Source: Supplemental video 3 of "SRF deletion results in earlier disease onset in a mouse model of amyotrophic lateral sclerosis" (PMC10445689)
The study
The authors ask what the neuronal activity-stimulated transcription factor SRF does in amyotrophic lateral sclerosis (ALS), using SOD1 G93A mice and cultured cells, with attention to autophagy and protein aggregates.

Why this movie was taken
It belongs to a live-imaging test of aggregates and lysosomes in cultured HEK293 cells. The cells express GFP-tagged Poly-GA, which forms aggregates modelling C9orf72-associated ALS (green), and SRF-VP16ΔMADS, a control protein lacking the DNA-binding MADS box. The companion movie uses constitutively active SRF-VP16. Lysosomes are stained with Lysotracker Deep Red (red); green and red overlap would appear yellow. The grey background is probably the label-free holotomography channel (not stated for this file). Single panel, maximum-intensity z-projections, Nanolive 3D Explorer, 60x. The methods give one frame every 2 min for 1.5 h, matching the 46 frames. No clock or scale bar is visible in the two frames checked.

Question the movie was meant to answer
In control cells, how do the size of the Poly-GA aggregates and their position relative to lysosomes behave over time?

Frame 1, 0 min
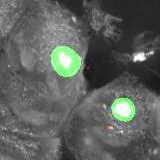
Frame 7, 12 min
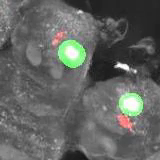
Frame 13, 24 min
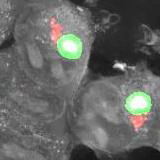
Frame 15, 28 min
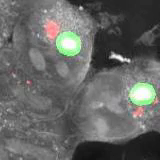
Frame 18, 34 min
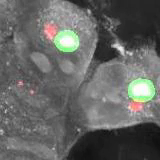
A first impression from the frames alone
The nucleus and the Poly-GA inclusion appear to turn together while the lysosome cluster turns less, so the inclusion slides past its lysosomes. The line joining the two nucleolus-like bodies slopes steeply down toward the lower cell at 0 min, is about level by 46 min, and tilts slightly the other way by 90 min. This is roughly 60 degrees of counterclockwise rotation by eye, and the long nucleolus-like body turns the same way. The inclusion moves around the presumed nucleus in the same direction by a similar or slightly larger angle. Between 12 and 90 min the lysosome cluster shifts only about half as much. The cluster therefore passes from one shoulder of the inclusion, over its top at 46-58 min, to the other shoulder by 80-90 min. Nuclear rotation relative to a steadier centrosome is known from other cells. Large aggregates are usually expected to sit with the centrosome, so an inclusion that travels with the nucleus would be unexpected. The overlap crescent that appears and thins around 46-72 min could then be a passing alignment rather than a stage of degradation. The notes mention turning early on but do not draw out this differential motion.

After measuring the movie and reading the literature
A turning nucleus and a sliding protein clump
In both measurable clump-bearing cells of one control movie, the clump moved around the nucleus in the direction the nucleus turned while its lysosome cluster moved less, but only in one of the two cells did the clump clearly travel further than the nucleus.

The tests that would decide the cause cannot be run here: there are no 3D stacks and no envelope or centrosome marker. What follows is motion in projection, in two cells of one movie.

In the upper cell the nucleus turns. The line joining its two nucleolus-like bodies rotates counterclockwise by about 50 degrees and eases back to a net 38. Registration of nuclear texture agrees and recovers artificial rotations exactly. A whole-field rotation is unlikely, because the lower nucleus turns clockwise, although control patches were not perfectly still.

The lysosomes do pass the inclusion. Seen from the inclusion they shift 64 degrees clockwise, from one shoulder over the top to the other, whatever the red threshold.

The proposed partnership needs correcting. The inclusion does not ride rigidly on the upper nucleus: it travels about 86 degrees to the nucleus's 38, and about 76 when the pivot is tracked independently. The lysosomes travel 20-28. They keep pace with the nucleus until 42 min, then stall while the nucleus and inclusion continue, so a steadier lysosome centre fits only that middle window. Inclusion and nuclear turning are correlated step by step, but the correlation falls from 0.85-0.90 to 0.63 once the pivot is independent.

The lower cell was the missing test. With finer registration its nucleus turns modestly clockwise, its inclusion moves the same way and its lysosomes hardly turn. Direction and lagging lysosomes therefore hold in 2 of 2 cells. Outrunning holds in only 1 of 2: one chain puts the lower inclusion behind its nucleus and another ahead. Its lysosome signal also almost vanished at 40 min, so some of its apparent 79-degree slide may be replacement by other lysosomes. The other three movies have no comparable arrangement.

The yellow overlap peaks at 48 min as the cluster lies over the inclusion and shrinks afterwards. That suits a passing alignment in a maximum projection, but real contact is not excluded. It is a caution for reading single cells, not evidence against the population plots in Figure 8.

The paper shows these cells in Figure 8E/F and reports no turning in the passages read. Nuclear rotation with co-moving organelles is already documented by holotomography (PMC6922317). What remains new is small: two cells in which a Poly-GA inclusion and its lysosomes move by different amounts beside a turning nucleus. A tether, the centrosome's role and the driving force are untested.

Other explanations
1) First reader's strict version: inclusion fixed to the nucleus, lysosomes held by a steadier centrosome. For: lysosomes stall at +3 deg during 42-72 min in the upper cell, and barely turn in the lower cell. Against: in the upper cell the inclusion gains about 40-48 deg on the nucleus, and lysosomes keep up with the nucleus until 42 min. Likelihood 20%.
2) Cell reshaping and crowding push a stiff inclusion without coupling to the nucleus. For: both cells translate and reshape; correlation with nuclear turning weakens with an independent pivot (0.63). Against: shared direction in 2 of 2 cells. Likelihood as a contributor 40%; not exclusive.
3) Depth tilt instead of in-plane turning. For: nucleolar separation falls from 37 to 26 px in the first 12 min. Against: most turning comes later, with separation 25-29 px until 78 min and patch NCC about 0.9. Likelihood 15%.
4) Stage or field rotation. Against: the two inclusion cells turn in opposite directions. Control patches were not still, however: the left neighbour stayed within 6 deg to 74 min, then read -18 to -20 (NCC 0.68-0.79); the lower-left patch read +20 by 22 min and ended at +46 with NCC 0.57. Under 5%.
5) Cluster replacement rather than sliding. For: in the lower cell the red signal nearly vanishes at 40 min (12 px) while the lysosome-inclusion angle jumps from -109 to -152 between 36 and 42 min, so part of its 79 deg shift may be different lysosomes lighting up. Lysosome identity is also unproven in the upper cell, though its cluster persists. Likelihood 30% as a contributor.
6) Overlap as degradation: the timing favours a passing alignment in projection, but contact is not excluded.

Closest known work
PMC6922317 (opened) is nearest. Same: Nanolive holotomography, whole-nucleus rotation (80-700 deg, 0.2-13 deg/min) with lipid droplets turning too, in mouse embryonic stem cells before mitosis and in preadipocytes; it cites nuclear rotation since the 1950s, including HeLa cells, and a dynein role. Our upper-cell rate of roughly 0.5-1 deg/min is in range. Different and left as new: HEK293 cells without visible mitosis, and a Poly-GA inclusion and lysosome cluster turning by different amounts.
PMC9033585 (opened by keyword only): aggresomes are perinuclear and seeded by centrosomal and satellite proteins. It gives the expected centrosomal site; the passages returned do not describe nuclear turning.
PMC6749095 (search result only): huntingtin inclusions in yeast are mobile and reversibly touch the vacuole; no nuclear rotation in the abstract.
PMC2593798 (search result only): huntingtin aggregates indent the nuclear envelope, a possible mechanical link, by immunostaining.
PMC4159571 (search result only): Poly-GA forms p62-positive cytoplasmic aggregates; motion not in the abstract.

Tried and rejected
Long-axis orientation of single nucleoli was too noisy. The first lower-cell registration failed at several steps (NCC 0.15-0.49); finer steps worked from frame 18 on, but one link near frame 14 remains weak (0.49) and different chains disagree by more than 10 deg. Registration was unreliable in Video 2 before frame 13 and in Video 4 around frames 19-28. Rigid attachment of the upper inclusion to the nucleus was rejected in projection: in the nucleus frame it moves from u=+16 to -7 px, lysosomes from -5 to +3 px while moving outward from 30 to 39 px. No duplicated frames were found.

